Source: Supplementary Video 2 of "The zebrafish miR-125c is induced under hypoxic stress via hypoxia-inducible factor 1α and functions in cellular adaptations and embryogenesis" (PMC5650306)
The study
The authors examine how miR-125c is regulated under low oxygen and what it does in cultured zebrafish cells and in embryos. For the embryo work they inject miR-125c mimics at the one-cell stage and compare injected animals with wild type.

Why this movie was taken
It belongs to the touch-evoked response assay at 3 days post fertilisation (dpf). Larvae raised in Petri dishes at 28.5°C are touched on the tail with an insect pin and filmed under a Nikon SMZ1500 stereomicroscope with a SPOT camera. This file is probably the wild-type, uninjected larva and its companion video the miR-125c-injected one; this is inferred from file order and the supplement's short titles, as the frames carry no label. Single panel, ordinary transmitted-light colour image, no fluorescent marker; the dark elongated object is the larva. No clock or scale bar is printed and the frame interval is not stated; only about 24 of the 50 frames are distinct, the others being repeats.

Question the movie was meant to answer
How, if at all, does the larva move when its tail is touched?

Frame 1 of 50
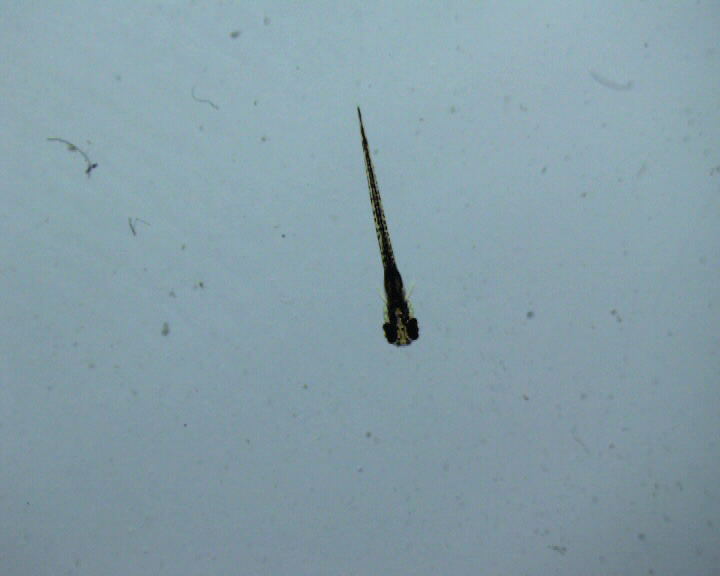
The larva is at rest, and the circuit this assay tests has not yet visibly been engaged. Its body is straight from head to tail tip, without a bend to either side, so the left and right trunk muscles are not contracting unequally, and no pin is in view. It lies dorsal side up, with both pigmented eyes showing symmetrically and thin pectoral fins held out behind the head. Melanophores darken the head, the trunk over the yolk and rows along the tail, and supply most of the contrast.

From other work, touch on the tail skin at this age is detected mainly by Rohon-Beard neurons, whose bodies lie in the dorsal spinal cord, with dorsal root ganglion neurons starting to contribute. They excite spinal interneurons and send signals to the hindbrain, where Mauthner and other reticulospinal cells can trigger a fast bend. Motor neurons then drive the segmented muscle, first on one side and then in alternation, as crossed inhibition silences the opposite side, and the larva swims off.

The pin therefore tests the whole chain, from skin sensation to muscle force. If this is the uninjected larva, as is probable, its response is the baseline for judging miR-125c excess. A resting posture alone cannot show that the chain works.

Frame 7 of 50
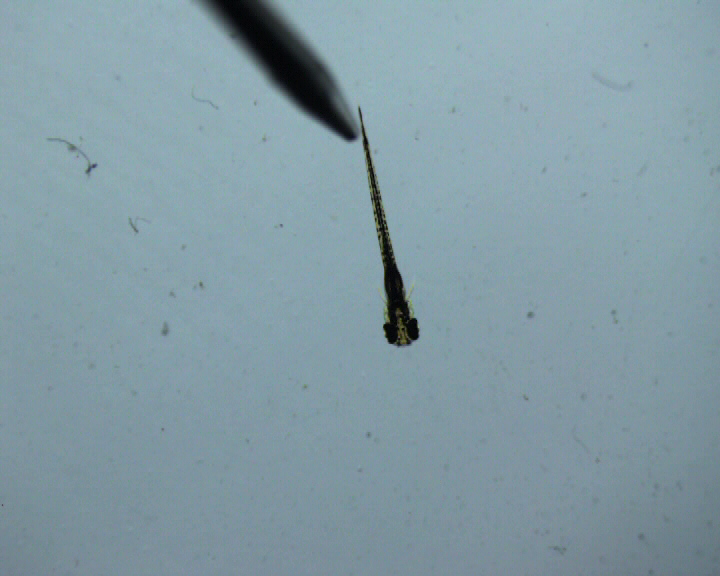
The larva stays at rest while the pin closes in, so the escape circuit still shows no motor output. The pin comes from behind and ends beside the last part of the tail, on the larva's right if the image is not mirrored. Head, pectoral fins and tail tip hold their places, and the tail is not pushed aside. The pin tip is blurred and the light around it is undistorted, so it is probably still above the water, and the stillness does not yet count as a failure to respond.

The approach itself did not trigger a turn. The larva could in principle see it, but from other work, visual escape is still immature around 3 dpf. A pin in the air should move little water over the lateral line hair cells, so neither input probably brought reticulospinal cells near threshold. A bend that begins only once the pin is in the water would point to touch, or to water movement near the tail, rather than to sight.

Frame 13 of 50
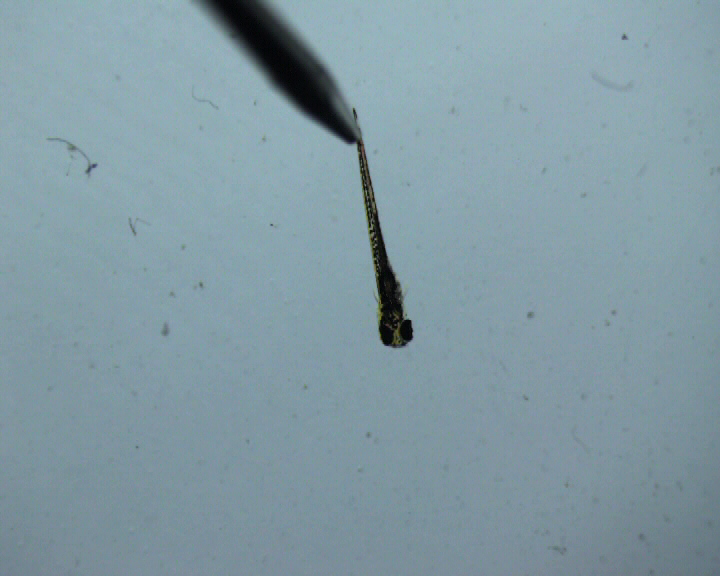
The larva has rolled part of the way about its long axis, yet it shows no escape bend, and the pin has probably not reached it. The roll appears between frames 9 and 11: the paired eyes lose their symmetry, the left flank turns upward, the dark yolk region bulges to the larva's left, and the whole body shifts about 3% of a body length to its right, toward the pin. The tail end now lies under the pin's outline, but the pin is still blurred and the light around it undistorted, as expected of a pin above the water, so this overlap is not evidence of contact.

The trunk stays nearly straight, which fits a passive roll better than the one-sided contraction of a C-bend. A body rocking to its right on its rounded belly would also move that way, so the shift needs no push from the pin. A brief contraction that ended between frames remains possible. The larva then holds the tilted posture, without swimming or righting itself. From other work, the swim bladder is usually not yet inflated at 3 dpf, so a resting larva is easily tipped, perhaps by slight water movement or weak muscle activity.

On this reading the touch neurons have not yet been tested, and the lack of swimming says nothing about their threshold.

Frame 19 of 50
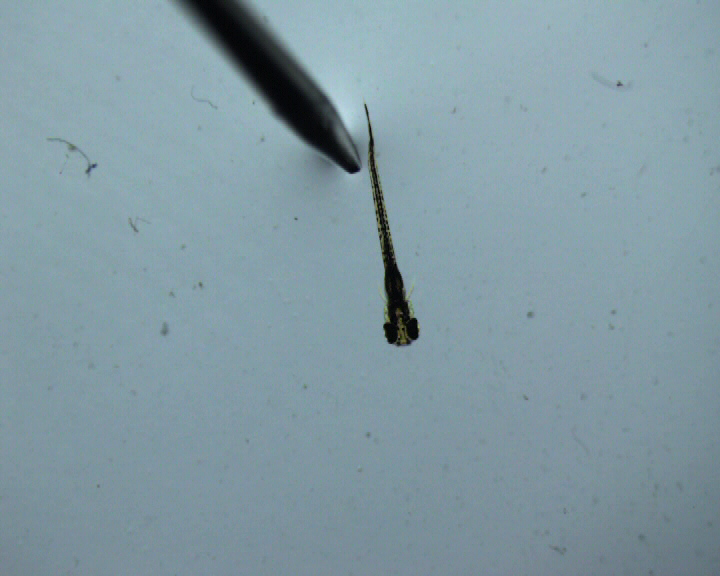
The larva returns to its dorsal-up posture but still does not escape. It stays tilted through frame 17, then by frame 19 both eyes and pectoral fins show symmetrically and the yolk region is centred again. The trunk stays nearly straight and moves about 3% of a body length back to the larva's left, to its starting place, with the head moving slightly less.

The larva may have righted itself actively. From other work, zebrafish begin to keep the dorsal side up at about 3 dpf, and tilt already drives eye movements through the utricle at 72 hours (PMC2941499). Vestibulospinal neurons contribute to posture by 4 dpf (PMC10723429), so a postural reflex at this age is plausible. Alternatively, the larva rocked back passively.

The pin is now entering the water: the light around it begins to distort at frame 17 and does so strongly by frame 19, when its edge also sharpens. The righting therefore coincides with disturbance of the water near the tail, which could have turned the larva, while the preceding roll began before the pin entered. The slight tail kink beside the pin could be refraction. A firm touch to the skin, and thus a fair test of the touch neurons, remains unproven.

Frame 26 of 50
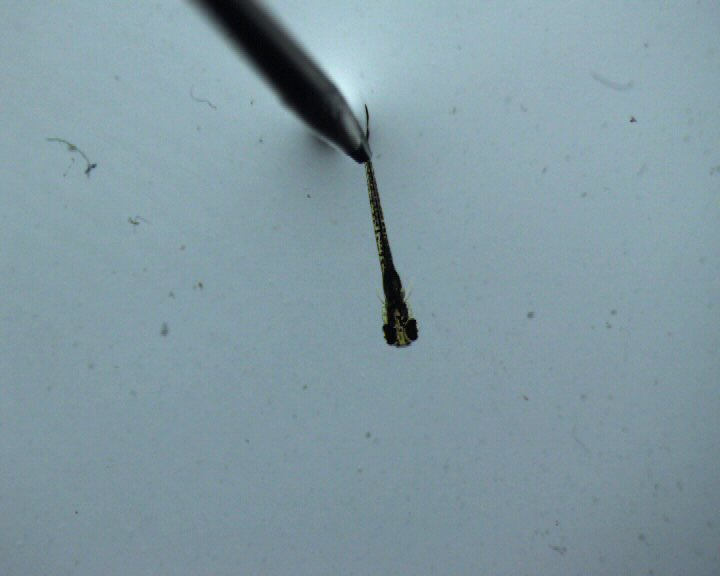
The larva makes no escape as the pin reaches its tail, so the circuit is still producing no visible swimming. The pin closes in from the larva's right through frame 24, and by frame 26 its tip crosses the tail about a fifth of a body length ahead of the tail tip, with the tail end still visible beyond it. This is the strongest evidence of touch so far, but the tail is not pushed to the left, so the pin may be pressing from above or still lie just over the skin. The body has leaned very slightly to its right since frame 21, a fraction of the earlier roll. The kink seen earlier changes as the pin moves, which favours refraction over muscle contraction.

If the pin is touching, it is probably deforming Rohon-Beard endings in the tail epidermis. From other work, these cells excite commissural CoPA neurons in the cord and also send signals to the hindbrain, where the Mauthner cell lies. In zebrafish of 30 to 34 hours, the bend away from a trunk touch survives cutting the cord off from the hindbrain (PMC4904276), so spinal neurons alone may suffice. The straight trunk here could mean that contact has only just begun or is below threshold; it does not yet show a failed response.

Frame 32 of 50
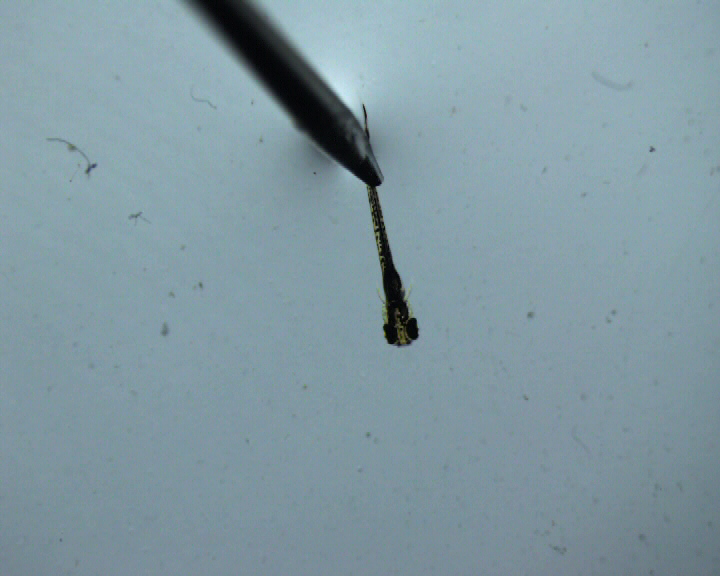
The larva still makes no escape, and the pin's path now makes contact less likely than I suggested at frame 26. The tip slides forward and crosses the tail to the larva's left, yet the tail ahead of it is not carried along, and the head, pectoral fins and trunk hold their places. A pin at the tail's own depth should push so thin a tail aside, so it is probably passing above it, perhaps still dimpling the water surface, which would also explain the small apparent shift of the tail tip.

On that reading, Rohon-Beard endings have not been deformed enough to drive the Mauthner cell. Light, slow pressure is an alternative: in Xenopus tadpoles these neurons adapt rapidly and respond best to sudden indentation. A delayed response looks less likely as the overlap lasts, but the unknown frame interval prevents ruling it out. The stillness therefore cannot yet be blamed on nerve or muscle.

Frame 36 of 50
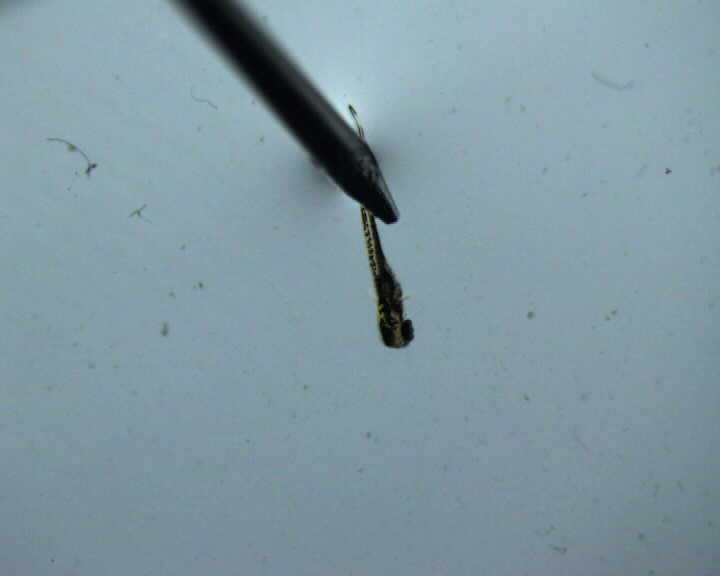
The larva rolls about its long axis again, without an escape bend or swimming. By frame 34 the eyes have lost their symmetry and the yolk region bulges to the larva's left, as in the first roll; by frame 36 the tilt is clearer. The trunk stays nearly straight while the body shifts about 4% of a body length to the larva's right, opposite to the pin's sideways advance. The tail tip is displaced too and looks broader, probably because the roll turns its flat fin fold toward us, with some refraction near the pin.

This roll repeats the first in direction and almost in size. The first began while the pin was probably still above the water, so rolling by itself does not show touch, and an unstable body rocking to its favoured side remains possible. Here, however, the pin is in the water and lies across the tail, and between frames 34 and 36 it moves forward by about a tenth of a body length, its largest advance since reaching the tail. It could be pressing one side of the tail down or moving water past it, though a weak postural contraction is possible.

A faster advance is also the kind of stimulus that would best excite Rohon-Beard endings if it indents the skin. Their input, if any, has still produced no visible one-sided trunk contraction. Tilt also stimulates the utricle, so later righting would test balance reflexes rather than touch.

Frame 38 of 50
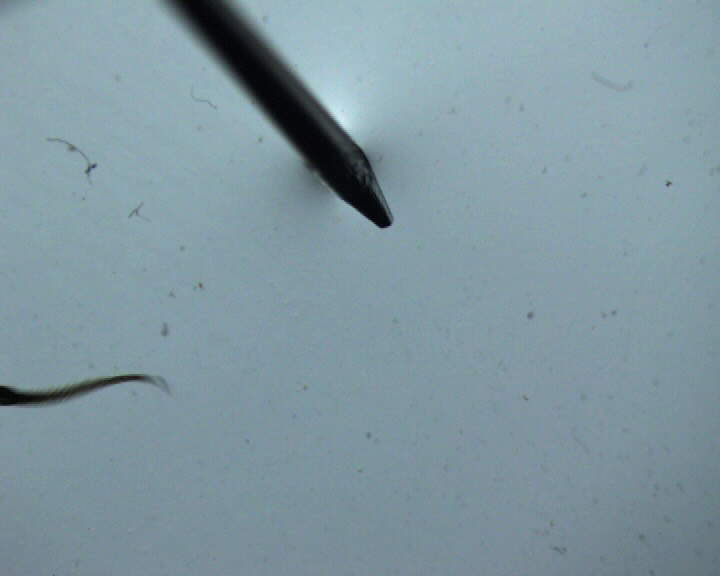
The larva has now escaped: the circuit fired, and the animal is swimming off within one step between distinct frames. Its head is already out of view and only the tail remains, roughly a quarter turn to the larva's right of its old heading, with the head nearly two body lengths away if its size is unchanged. The pin barely moved, so the larva was not dragged; its own muscle drove this.

The tail curves one way and then the other, and its tip is motion-blurred. That S-shape means segments along the body are contracting on opposite sides, as expected of a wave travelling tailward. From other work, excitatory V2a interneurons drive this rhythm while crossed glycinergic inhibition keeps the sides alternating.

The opening bend fell between frames, so neither its shape nor the cell that triggered it can be read here. Mauthner firing is one possibility; in younger zebrafish a trunk touch can evoke the bend through the spinal cord alone (PMC4904276). Touch is the likeliest trigger, since the escape follows the pin's quickest advance over the tail, and the earlier stillness probably reflected weak or absent contact rather than a faulty circuit. Water movement, a delayed response or a spontaneous swim cannot be excluded.

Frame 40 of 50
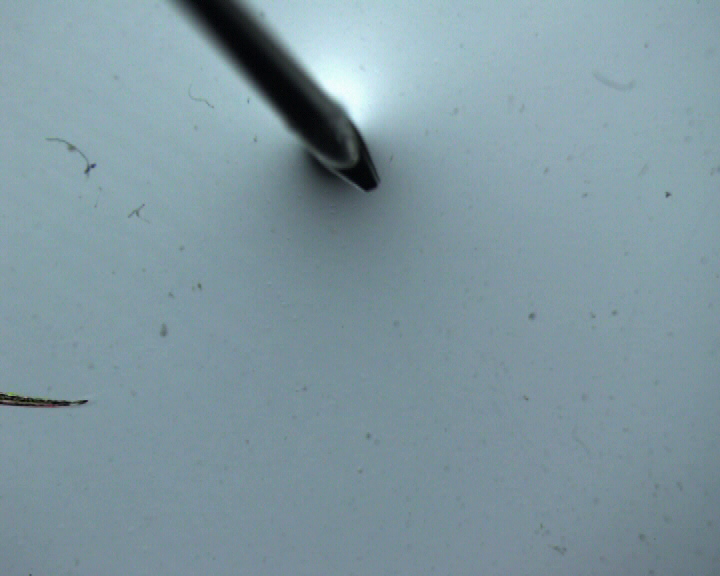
The larva is still moving away but has slowed sharply, as if the escape burst is ending. Its tail tip advances only about half the visible tail length of frame 38, a third of a body length, compared with about 1.4 body lengths for the tail tip over the previous step, turn included, assuming the steps last equally long. The heading is almost unchanged, so the large turn was confined to the start.

The visible end of the tail has straightened and its tip is no longer smeared, which suggests that the beating has weakened and the larva is gliding. A snapshot between beats could look the same, however, and the rest of the body is out of view.

The pin is drawing back and has not followed the larva, so continued touch is not needed to sustain this movement. From other work, a brief sensory input can start spinal swimming that outlasts it, then fades as excitatory drive to motor neurons falls. At this scale, water drag stops a larva quickly once thrust ends.

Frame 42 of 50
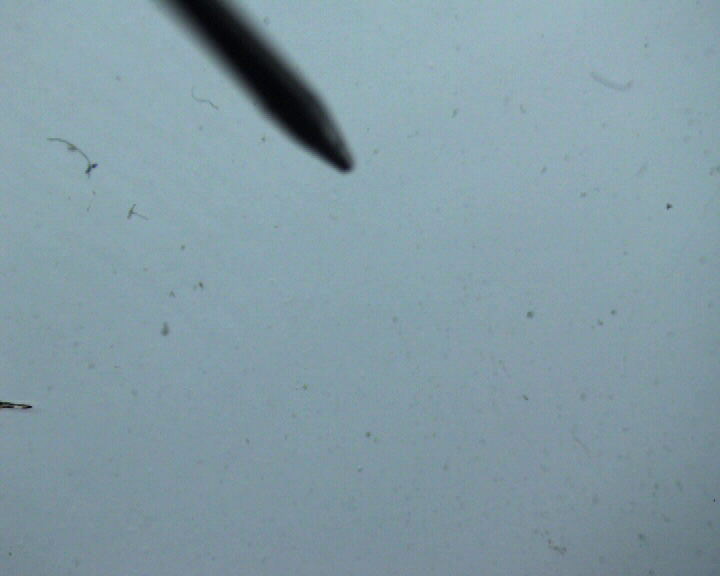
The larva keeps moving away on nearly the same heading at low speed, so its escape has tapered into slow travel without a second large turn. The tail tip advances by about two thirds of the tail length still visible at frame 40, nearly a quarter of a body length, while suspended particles move far less, so the larva is not simply drifting with the water.

The remaining tail end is nearly straight and unsmeared, but it lies about 2% of a body length to the larva's left of the line it was following. My earlier preference for gliding is now less secure: such a sideways shift could be a weak tail beat or a slight yaw, and from other work, drag brings larvae this small to rest soon after thrust stops, so movement across another step may need some continuing spinal rhythm. The unknown frame interval and hidden trunk leave glide and weak beating both possible.

The light distortion around the pin has vanished, so the pin has probably left the water. Movement therefore outlasts the stimulus, as expected if the spinal circuit sustains its own rhythm or momentum carries the body on.

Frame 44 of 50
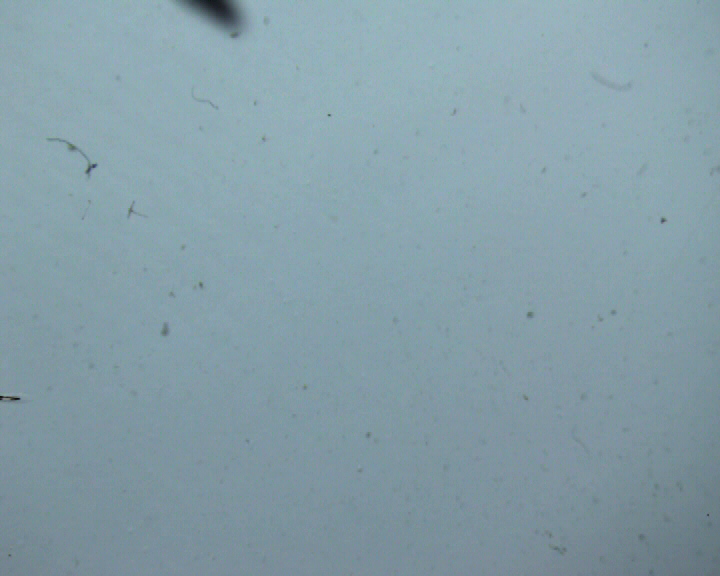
The larva has slowed to a creep, so the escape looks like a single short bout that is ending. Its tail tip advances only about a third of the short length still visible at frame 42, roughly 5% of a body length and a fifth of the previous step if the steps last equally long. The pin is nearly out of view, and no renewed burst appears.

The tail end also shifts to the larva's right, by nearly as much as it moves forward, reversing the small leftward shift of the previous step, and it stays straight and unsmeared. The clearest suspended specks move toward the larva's left, so water drift does not explain this. A weak alternating beat fits best, though a slow yaw of the hidden body could also do it.

Probably excitatory drive to the motor neurons is fading, and water drag is absorbing the remaining momentum. With the trunk hidden, the strength of any muscle activity there cannot be judged.

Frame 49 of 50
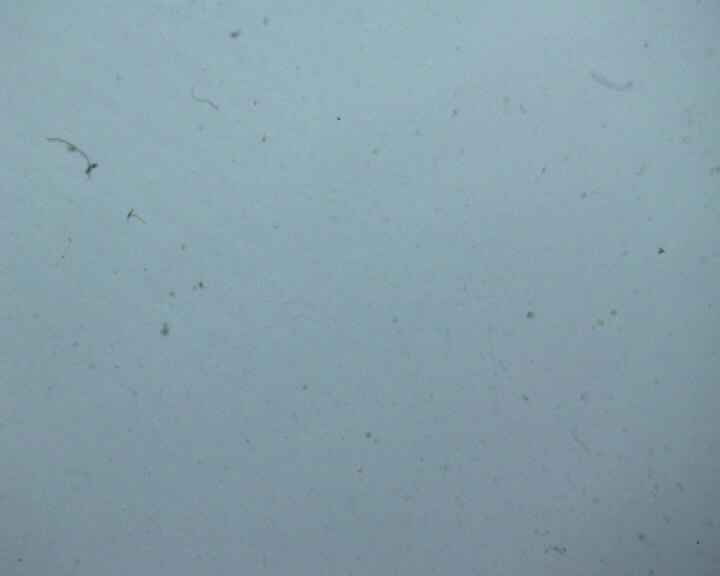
The larva creeps out of view with no second burst, probably carried by a glide or weak tail beating. The remaining tail end advances by most of its short visible length at frame 47, about 7% of a body length and somewhat more than in the step before, on nearly the same heading, and is gone by frame 49.

The tail end also shifts slightly back to the larva's left, so over successive steps it has gone left, right and left again. Steady drift cannot produce that alternation; a weak spinal rhythm in the hidden trunk can, although too few positions are sampled to prove it. The clearest suspended specks move about as far as the larva, but mainly across its path to its left, so water flow may add to this last sideways shift and explains little of the forward creep.

The larva can thus turn and swim away rapidly with the pin at its tail, which requires working motor neurons and muscle. Touch is the likeliest trigger but unproven. If this is the uninjected animal, it gives one baseline response; latency, speed and bout length cannot be measured here.

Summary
A larva at 3 dpf turns skin touch into flight through a short chain. From other work, Rohon-Beard neurons in the tail skin excite spinal interneurons and signal to hindbrain cells such as the Mauthner neuron, and motor neurons then drive a fast bend followed by alternating left-right swimming. In younger zebrafish the spinal part alone can produce the bend to a trunk touch (PMC4904276).

Here the larva rests straight and dorsal side up at frame 1. It stays there as the pin nears its tail at frame 7, tilts partly onto its right side between frames 9 and 11 while the pin is probably still above the water, and is upright again by frame 19, as the pin enters the water. The pin overlaps the tail from frame 26 without pushing it aside, and a second, similar roll begins by frame 34. Between frames 36 and 38 the larva turns about a quarter turn to its right and swims away, its tail in an S-shaped wave. By frame 40 it has slowed sharply, and it is out of view by frame 49, probably gliding or beating its tail weakly. Seconds cannot be assigned because the frame interval is unknown.

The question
The movie answers partly. The larva responds with a large turn and a fast swim that carries its head nearly two body lengths within one distinct step (frames 36 to 38), then slows without a second burst (frames 40 to 49). The pin barely moves during that step, so muscle, not dragging, moved the larva. Its motor output clearly works, and its sensory-to-motor chain probably does.

Contact is plausible at frames 34 to 36 but never proven, so touch remains the likeliest trigger rather than the demonstrated one. The initial bend, latency and speed cannot be resolved. The companion video, probably of an injected larva, shows an animal with a bent body that also stays still under the pin and then moves abruptly, but it loops near its starting place instead of leaving. The visible difference is therefore in posture and swimming path more than in whether the larva moves. One larva of each kind, with treatment inferred, cannot establish an effect of miR-125c.

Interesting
1. The larva rolls twice toward the same side by a similar amount, with little trunk bending (frames 11 and 36), and rights itself once. The first roll precedes the pin's entry into the water, so touch is not needed for it. A larva that probably lacks an inflated swim bladder may rock passively, while utricular reflexes restore posture. The rolls are clear; their cause and active righting are guesses. Test by filming untouched and tilted larvae, with and without utricular otoliths, at high speed.

2. The larva does nothing visible while the pin lies over its tail, then escapes after the pin's largest advance there (frames 34 to 36). This could reflect a threshold for sudden skin deformation. Confidence is low, because contact and its strength are unknown and a delayed response is possible. Test with calibrated probes at different speeds while imaging calcium in Rohon-Beard and Mauthner neurons.

3. The larva turns right when the pin tip lies to the left of its tail (frame 36). A left Mauthner cell, whose axon crosses to excite right-side motor neurons, could produce this, and so could crossed spinal CoPA neurons. The direction is clear, the mechanism uncertain, since the shaft spans both sides. Test with repeated left and right touches, then ablate one Mauthner cell or cut the cord behind the hindbrain.

